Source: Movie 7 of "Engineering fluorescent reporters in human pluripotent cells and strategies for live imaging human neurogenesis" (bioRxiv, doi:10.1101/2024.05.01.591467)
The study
The authors use piggyBac transposition to make human pluripotent stem cell lines carrying fluorescent reporters, differentiate them into spinal cord or cortical neural rosettes, and film cell behaviour live.

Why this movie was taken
It is one of several close-ups of single neural progenitors in cortical rosettes, made from the human iPSC line ChiPS4 and filmed at about day 28-30 of differentiation. No drug or mutation is described. Cells express F-Tractin-mKate2, which binds filamentous actin; it is shown in greyscale, brighter where there is more signal. Single panel. Confocal stacks (18 slices, 0.8 µm apart, 63x objective) were taken every 310 s and smoothed with a Gaussian blur; whether the movie shows one slice or a projection is not stated. The printed clock runs from -100 to 130 min; what defines time zero is not stated. The frames do not label the apical and basal sides. Scale bar 5 µm according to the movie legend (the matching figure panel gives 10 µm).

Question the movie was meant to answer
How do the shape and behaviour of a cortical progenitor, and the distribution of F-Tractin in it, change over time?

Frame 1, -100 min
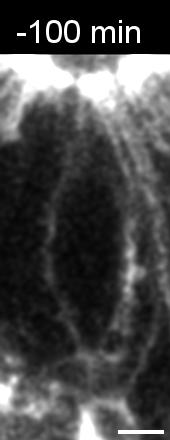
This is a cortical neural progenitor in a rosette, an epithelium in which elongated cells normally anchor an apical endfoot at a central lumen through adherens junctions backed by actin and myosin, and send a thin process basally. In such epithelia the nucleus travels along the cell with the cell cycle, usually dividing at the apical surface, and a differentiating daughter later loosens its apical attachment. F-Tractin-mKate2 reports filamentous actin, so the movie can follow cortex, junctions and protrusions together and ask how they are remodelled as the cell changes shape.

At -100 min the progenitor appears to be a non-mitotic spindle. Actin is by far densest in a belt of neighbouring endfeet at one end, which is probably the apical, junctional surface, and the cell narrows towards it. Its sides carry only a thin cortex, somewhat stronger and more uneven along one flank, where neighbouring membranes may contribute. The wide, signal-poor middle probably holds the nucleus, which would swell the cell there, although no nuclear marker confirms this. At the opposite, presumably basal, end the cell tapers into a mesh of small actin-outlined profiles and bright patches, so its own basal process cannot be separated from neighbouring processes. The cell shows no mitotic rounding or cleavage furrow.

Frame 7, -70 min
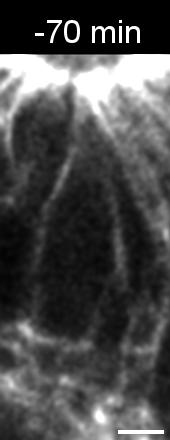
The progenitor has shifted its bulk away from the presumed apical surface, turning from a spindle tapered at both ends into a wedge with a narrow apical neck and a broad, blunt basal side. The basal taper disappears mainly between about -95 and -85 min. Afterwards, F-Tractin marks a patchy line across the new base, which becomes a clearer, curved boundary by -75 to -70 min. Basalward movement of the nucleus would widen the cell in this way, but the nucleus is unlabelled, and a tilt of the cell through the optical section could contribute.

The actin at the base may be cortex reinforced where the cell body presses on neighbouring processes, though those neighbours could supply part of it. The basal process is no longer traceable, which does not show that it retracted. The apical actin belt stays dense and the neck still reaches it, so there is no sign of detachment. The uneven flank actin has thinned, and there is still no mitotic rounding.

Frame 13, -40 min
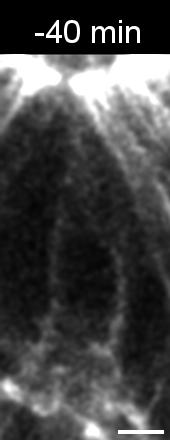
The progenitor first gathers its bulk basally beneath a longer, thinner apical neck, then slims. By -60 min F-Tractin outlines a teardrop, and by -40 min the body is roughly a quarter narrower, with nearly parallel sides. Throughout, the neck carries about twice or more the probe signal of the body interior, as expected if cytoplasm fills the neck and a probe-excluding nucleus fills the body, so further basal movement of the nucleus probably lengthens the neck. The broad neighbour on one side spreads into the space beside the neck, so crowding may help squeeze the cell.

The actin boundary across the base is temporary: it is distinct, though uneven, until -50 min, breaks up by -45 min and is lost by -40 min, while the side cortex continues towards the basal mesh. The cell may be disassembling this cortex and extending basally, but the boundary could equally have been a neighbour's membrane that moved away or left focus.

The apical belt stays dense. The neck's edges are blurred by -40 min, but a strip of F-Tractin-containing cytoplasm a few micrometres wide still leads towards the belt, so attachment is likely though its endfoot is not resolved. Mitotic rounding is still absent.

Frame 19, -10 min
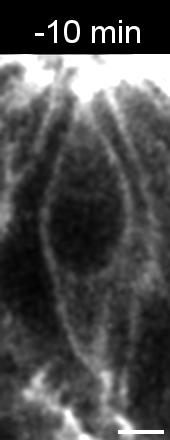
The progenitor reverses its earlier basal shift: its bulk moves toward the presumed apical surface and the cell becomes a spindle again. From -35 to -25 min the body widens and one flank reaches the apical belt as an increasingly distinct line. By -20 to -15 min the widest part lies closer to the apex, and the basal side draws into a taper. At -10 min F-Tractin-containing cytoplasm surrounds a smooth, signal-poor oval, very probably the nucleus.

In neural epithelia, nuclei move apically in G2 before division, driven by microtubule motors and, in some tissues, actomyosin. That would fit here, but cell-cycle stage is unmarked and the cell is not yet rounding. Neighbours also rearrange and the contours sharpen, so passive displacement or a focal shift may contribute.

Both flanks now converge on the dense apical actin, strengthening the case for continued attachment. The narrow basal taper enters the mesh, consistent with a retained basal process.

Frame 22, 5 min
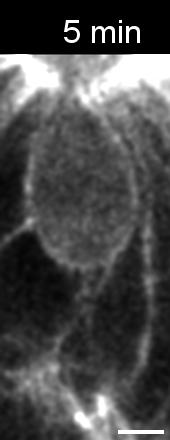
The progenitor enters mitosis, and F-Tractin first gathers on the basal side of its nucleus. At -5 min the smooth oval still largely excludes the probe, but a band lines its basal edge, about 1.5 times brighter than the cytoplasm just below it and three times brighter than the oval; the apical edge has no such band, and at -10 min it was barely detectable. A bright knot also flares in the basal taper, perhaps in this cell's process. At 0 min probe fills the interior and the oval is gone, fitting nuclear envelope breakdown, although chromatin and envelope are unlabelled; zero on the clock probably marks it. The basal actin persists as a cup, about twice as bright as mid-cell, and disperses by 5 min. In some human cell lines a perinuclear actomyosin network forms in prophase and contracts after breakdown, pushing chromosomes inward (PMC13258745). A one-sided version here could do that, or could push the nucleus apically; neither is shown.

Rounding follows: the taper becomes a blunt V at 0 min and a smooth, cortex-lined curve by 5 min, while the body widens by about a quarter beneath the apical belt. In other mitotic cells, cortical tension and osmotic pressure drive this (PMC7423972). The cell still narrows towards the belt, which dims locally. Thin strands run basally from its base, perhaps a stretched basal process or neighbours' membranes.

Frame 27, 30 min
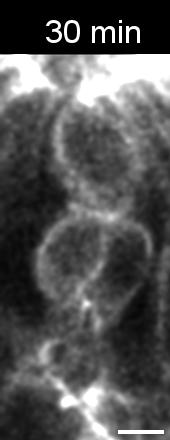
The progenitor divides along its apicobasal axis, leaving one daughter beneath the apical belt and the other basal to it. It finishes rounding by 10 min. At 10-15 min a band about a quarter dimmer than the cytoplasm on either side crosses the mid-cell parallel to the apical surface, and it is gone by 20 min. This is probably the metaphase plate excluding the probe, so the division axis would already be set before furrowing, though chromatin is unlabelled. At 15-20 min a signal-poor, actin-bordered wedge indents or overlaps the basal side, perhaps a neighbour pressing in or a basal protrusion of the cell itself. Between 20 and 25 min F-Tractin resolves two rounded bodies joined at a bright constriction, the lower one occupying the wedge's place and larger in this section. Anaphase and furrowing by an actomyosin ring would explain this speed, about 25 min after envelope breakdown.

The cleavage plane lies nearly parallel to the apical surface. In early human forebrain neuroepithelium most cleavages are perpendicular to it (PMC5290330), so this is a minority orientation that can separate apical from basal attachments. The upper daughter still abuts the belt; the lower shows no apical contact, and strands below it may be an inherited basal process. By 30 min signal-poor interiors suggest re-forming nuclei. The interface stays actin-rich, but abscission is unresolved, and the dark compartment beside the lower daughter may be a neighbour.

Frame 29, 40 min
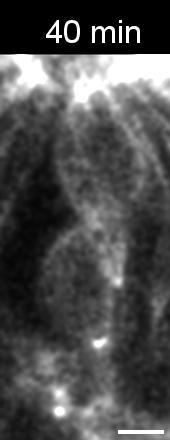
The daughters leave their rounded mitotic shapes and probably begin rebuilding the elongated form of neural epithelial cells. At 35 min an F-Tractin-rich wedge runs from their interface along the upper daughter's flank to the apical belt, squeezing that daughter's signal-poor interior, probably its nucleus, to one side. It could be the lower daughter sending a process apically to regain contact, or cytoplasm of the upper daughter itself. By 40 min only a faint strip remains there, so reattachment is unproven.

A second actin-rich wedge lengthens basally from the interface along the lower daughter, ending in a bright tip by 40 min. This may be the upper daughter regrowing a basal process, driven by branched actin as in other protrusions, although its owner is unresolved.

The lower daughter elongates and its cortex fades, fitting post-mitotic relaxation of cortical tension, though signal in the basal mesh also falls, so focus may contribute. The bright spot at its base persists, perhaps marking an inherited basal process.

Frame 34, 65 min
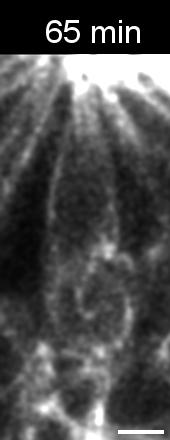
The daughters take on different shapes. The upper one re-elongates, its flanks becoming long lines that converge on the apical belt by 60-65 min while its signal-poor body lies farther basally. Basal return of the nucleus in early G1 would fit, though the nucleus is unlabelled. One flank now seems to run on past its sister toward the basal mesh, so this daughter may be growing basally alongside it, or the two cells overlap.

The lower daughter compacts into an actin-outlined oval by 50 min and still shows no clear apical contact. The wedge noted earlier reaches the bright basal spot by 45 min, then merges into a thick flank; its owner remains unresolved. From 60 min, F-Tractin gathers in patches at the lower daughter's apical-facing end, with a brief lateral spike and then a curled edge, probably exploratory protrusions, though either sister or a neighbour could own them. The basal spot fades by 65 min, through actin disassembly or loss of focus. Lasting fate asymmetry cannot be judged yet.

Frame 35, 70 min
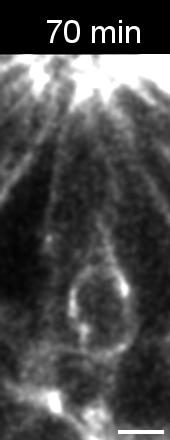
The lower daughter becomes a teardrop, tapering apically from a closed, actin-lined oval, so it may be starting to send a process back toward the apical surface. The taper rises from the site of the F-Tractin patch seen at 65 min, as expected if that patch was assembling protrusive actin. It runs beside the upper daughter's flank but fades well short of the belt, so apical contact is not restored. In early mammalian cortex, a daughter detached from the apical surface during division regrows its apical endfoot, but this is not seen at neurogenic stages, when such cells leave (PMC7892903). Which rule applies in this rosette is unknown, and the sister's or a neighbour's membrane may contribute to the taper.

F-Tractin is now concentrated in patches on both sides of the oval, and the curled edge noted earlier now looks more like part of this daughter's cortex than a protrusion. The upper daughter keeps long, fainter flanks toward the belt. The belt and basal mesh also change abruptly, so a focal shift may sharpen this picture.

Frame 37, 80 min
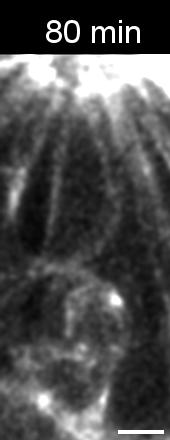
The lower daughter loses its apical taper, so its reach toward the apical surface is either brief or was misread. By 75 min a smooth, F-Tractin-rich dome closes the oval. A strand above it bends into the upper daughter's flank, so the 70 min taper may have been partly that sister's membrane, although a thin process running along the flank to the belt remains possible.

The upper daughter broadens basally while keeping its narrow apical end, and by 80 min a diffuse actin band crosses beneath its body. Continued basal return of its nucleus would explain this, with the body now resting on its sister or a neighbour.

The lower daughter's cortex then fades and its outline opens basally, while the shoulder patch condenses into one bright spot. Cortical actin may be disassembling around a contractile or protrusive focus, but the rapid fading also fits the cell leaving the focal plane. The band extends over a dark compartment beside it, whose owner is unclear.

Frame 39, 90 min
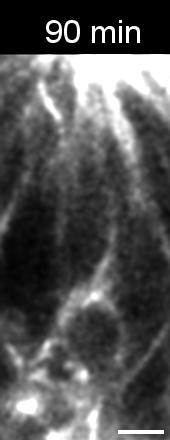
The lower daughter again tapers toward the apical surface, reviving the idea that it is sending a process back to regain apical contact. At 85 min a broad actin-lined dome spans both this daughter and the compartment beside it; an internal membrane, continuous with the daughter's edge at 80 min, separates the two, so the daughter itself has not widened. Its bright shoulder spot stretches along the cortex. By 90 min F-Tractin caps a smooth, signal-poor oval, probably its nucleus, and a bright spot sits where the taper begins. If this is the same spot, its actin may have shifted from the shoulder to feed protrusion. The taper covers nearly half the distance to the belt, about 9 µm, before fading, so reattachment is unproven. Its return weakens the 80 min reading that the reach had ended, although it also lines the upper sister's flank and could belong to her.

The upper daughter's base is sharply lined at 85 min, but by 90 min that boundary and the band beneath have become part of the slanting cap, as the neighbouring dark compartment extends basally. Neighbours may be pushing past, but the whole field changes more in this interval than in any other, so a focal shift is likely and the match between the ovals at 85 and 90 min is less secure than at other times.

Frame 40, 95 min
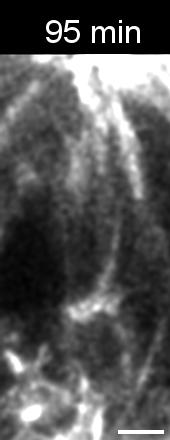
The lower daughter concentrates F-Tractin at its apical-facing end while keeping the slender taper toward the apical surface. The bright spot at the taper's base is replaced by a thick, uneven band across the shoulder, with one end jutting sideways. Below it, the signal-poor oval, probably the nucleus, sits slightly farther basally and its side cortex is weaker. Actin may be moving from the general cortex into a protrusive base, perhaps branched actin feeding the process, although contraction there or the upper sister's basal membrane pressed against this cell could also build such a band.

The taper persists along nearly the same curved path, which favours a real process or a stable sister flank over a one-frame artefact. It thins and fades before the apical belt, so contact remains unproven and clear elongation cannot be claimed. Neighbouring membranes near the belt are rearranged abruptly, so a focal change probably contributes to the altered cortex.

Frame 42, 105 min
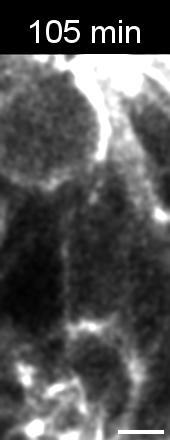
A neighbour beside the upper daughter's neck is probably rounding for mitosis: between 95 and 105 min its uneven outline becomes a smooth, broad curve against the apical belt, and F-Tractin fills its interior evenly, as in the mother at 0-5 min. The actin-rich membranes along the neck bow around it, so its rounding probably pushes the neck aside.

The lower daughter's supposed apical process now looks doubtful. At 100 min the strand is thinner and straighter, paired with a faint line on the opposite side; by 105 min it has nearly vanished while the other line sharpens. Both lines rise from the lower daughter's actin-rich shoulder and bracket a signal-poor compartment, so they are more likely the upper daughter's flanks, its body resting on its sister.

The shoulder actin narrows to a compact bar, perhaps the sisters' shared contact. A small actin-outlined loop on the lower daughter's side gives way to a dense patch, possibly a retracted bulge or a passing neighbour process.

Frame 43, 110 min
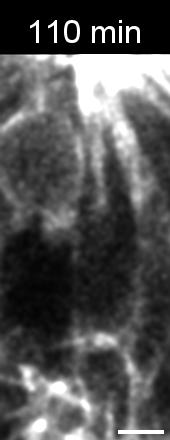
The upper daughter now looks like an elongated progenitor still tethered at the apical surface. Two F-Tractin-lined membranes converge on the belt and enclose a signal-poor neck that opens into the broad body resting on its sister. One flank can be followed, faintly in places, from the belt to the sister's shoulder, strengthening the view that the supposed apical process of the lower daughter was this cell's membrane.

The lower daughter's compact actin bar becomes a curved cap continuous with its side cortex, sealing its apical-facing end, and lies about 1.5 µm farther basally than at 105 min. That fits a shared contact between the sisters, carried basally as the upper body extends, or a cortex being rebuilt; no apical process is visible.

The probable mitotic neighbour is still round and evenly filled but its visible cross-section falls by over a third, and it now lies deeper, with an actin-rimmed apical edge and a faint compartment between it and the surface. Division with the sister out of plane would shrink it about this much, as it did the mother, but no furrow is seen. The thick membrane bowed around it is gone and the neck straightens, as though pressure eased. Such a large change within one interval, alongside an altered belt, may include a focal shift, so division or basal movement of this neighbour is unproven.

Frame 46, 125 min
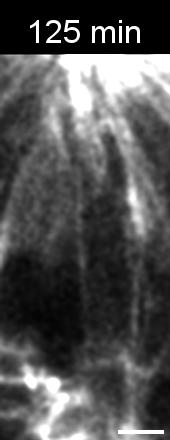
The upper daughter keeps an elongated, apically tethered form while its body slims slightly and its base shifts basally by roughly 2 µm. From 115 min thin F-Tractin lines bound it on both flanks. An oblique strand partly divides its neck until 120 min, so a neighbour may overlap there, but by 125 min the signal-poor neck opens into the body. A bright actin streak on one flank reaches farther basally, perhaps a reinforced cell contact.

The lower daughter's cap stays sharp at 115 min, then fragments by 120 min and is only diffuse by 125 min, along with the oval. Cortical actin may be disassembling, or the cell may be leaving focus; it still shows no apical process.

The rounded neighbour shrinks and gains a darker interior at 115 min, then becomes a wedge tapering to the belt. Division out of plane, leaving a re-elongating daughter in view, would fit, but no furrow was visible and a focal shift remains possible.

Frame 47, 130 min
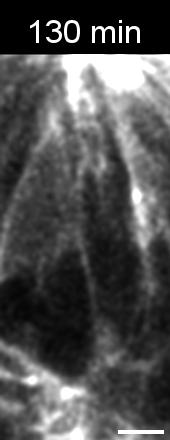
The upper daughter ends the movie as a slender, apically directed cell, now tapering basally as well. Its signal-poor body, probably containing the nucleus, narrows as the flank beside the large dark compartment bows inward by roughly 1 µm, so that neighbour may be squeezing it. Its base draws in toward a diffuse F-Tractin patch, which could mark a forming basal process or contact with its sister, although neither is resolved.

A forked actin strand again crosses the neck, leaving a narrow channel beside the bright flank. Its return after one clearer frame favours an overlapping neighbour over a cell that had opened its neck. The flank streak becomes a compact spot with a weaker tail, perhaps actin concentrating at a cell contact.

The lower daughter has no traceable outline or apical process. Since membranes around it sharpen while it stays diffuse, it may have moved out of focus, but its attachment and fate remain undetermined. The former rounded neighbour remains wedge-shaped, without a visible sister.

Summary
Cortical progenitors form an epithelium in which each cell keeps an apical actin-junctional attachment while its body, carrying the nucleus, moves along the apicobasal axis. This probable progenitor starts as a spindle beneath a dense F-Tractin belt (-100 min). Its bulk shifts basally until about -40 min, then apically by -10 min, consistent with interkinetic nuclear migration into G2. At -5 min F-Tractin lines the basal edge of the nucleus, and at 0 min it fills the signal-poor oval, probably as the nuclear envelope breaks down. The cell rounds beneath the belt (5-10 min) as cortical tension presumably rises, and a dim mid-cell band parallel to the apical surface, probably the metaphase plate, appears at 10-15 min. It divides between 20 and 25 min with a cleavage plane nearly parallel to the apical surface. The apical daughter re-elongates by 60-65 min, extends basally and ends as a slender cell converging on the belt. The basal daughter becomes an actin-lined oval by 50 min and shows tapers and actin caps at its apical-facing end (70-110 min), but no proven apical contact. Its outline is lost by 125 min, possibly through focus.

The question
The movie answers partly. Shape changes are clear through division: spindle (-100), basally broad wedge (-70), spindle (-10), rounded cell (5-10), two bodies (25). F-Tractin is always densest apically. It marks a thin interphase cortex, gathers on the basal side of the nucleus just before envelope breakdown (-5) and persists there as a cup at 0 min, spreads through the mitotic interior at 0-5 min, lines the sister interface at 25-30 min, then forms patches and caps on the basal daughter (70, 95, 110 min). Afterwards the answer weakens: the basal daughter's apparent apical process (70, 90-95 min) is more likely its sister's flank, judging from 105-110 min. Basal processes, attachment and fates stay unresolved because neighbours are labelled and focus may shift, most of all between 85 and 90 min.

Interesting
1. F-Tractin accumulates on one side of the nucleus, the basal side, for one to two frames before and at envelope breakdown. It could resemble the prophase perinuclear actomyosin network that gathers chromosomes in some cell lines (PMC13258745), or push the nucleus apically. I am confident of the accumulation, not of its function. Imaging every 30 s with chromatin and myosin labels, and acute formin, Arp2/3 or myosin inhibition in late G2, would separate these.

2. The division separates an apically tethered daughter from one without visible apical contact. This could produce unequal attachment inheritance and perhaps fate. I am confident of the orientation, but not of lasting asymmetry. Sparse membrane labelling with ZO-1, followed by SOX2/TBR2 staining of the tracked daughters, would test it.

3. The actin line between the sisters moves about 9 µm basally from 85 to 125 min, while F-Tractin gathers along it in caps and patches. The upper daughter's returning nucleus may push its sister basally and reinforce their contact, or the caps may be failed attempts by the basal daughter to regrow an apical process. The movement is clear, the owner of the actin is not. Differently coloured sisters would assign the membrane; Arp2/3 or myosin inhibition after division would separate protrusion from contraction.

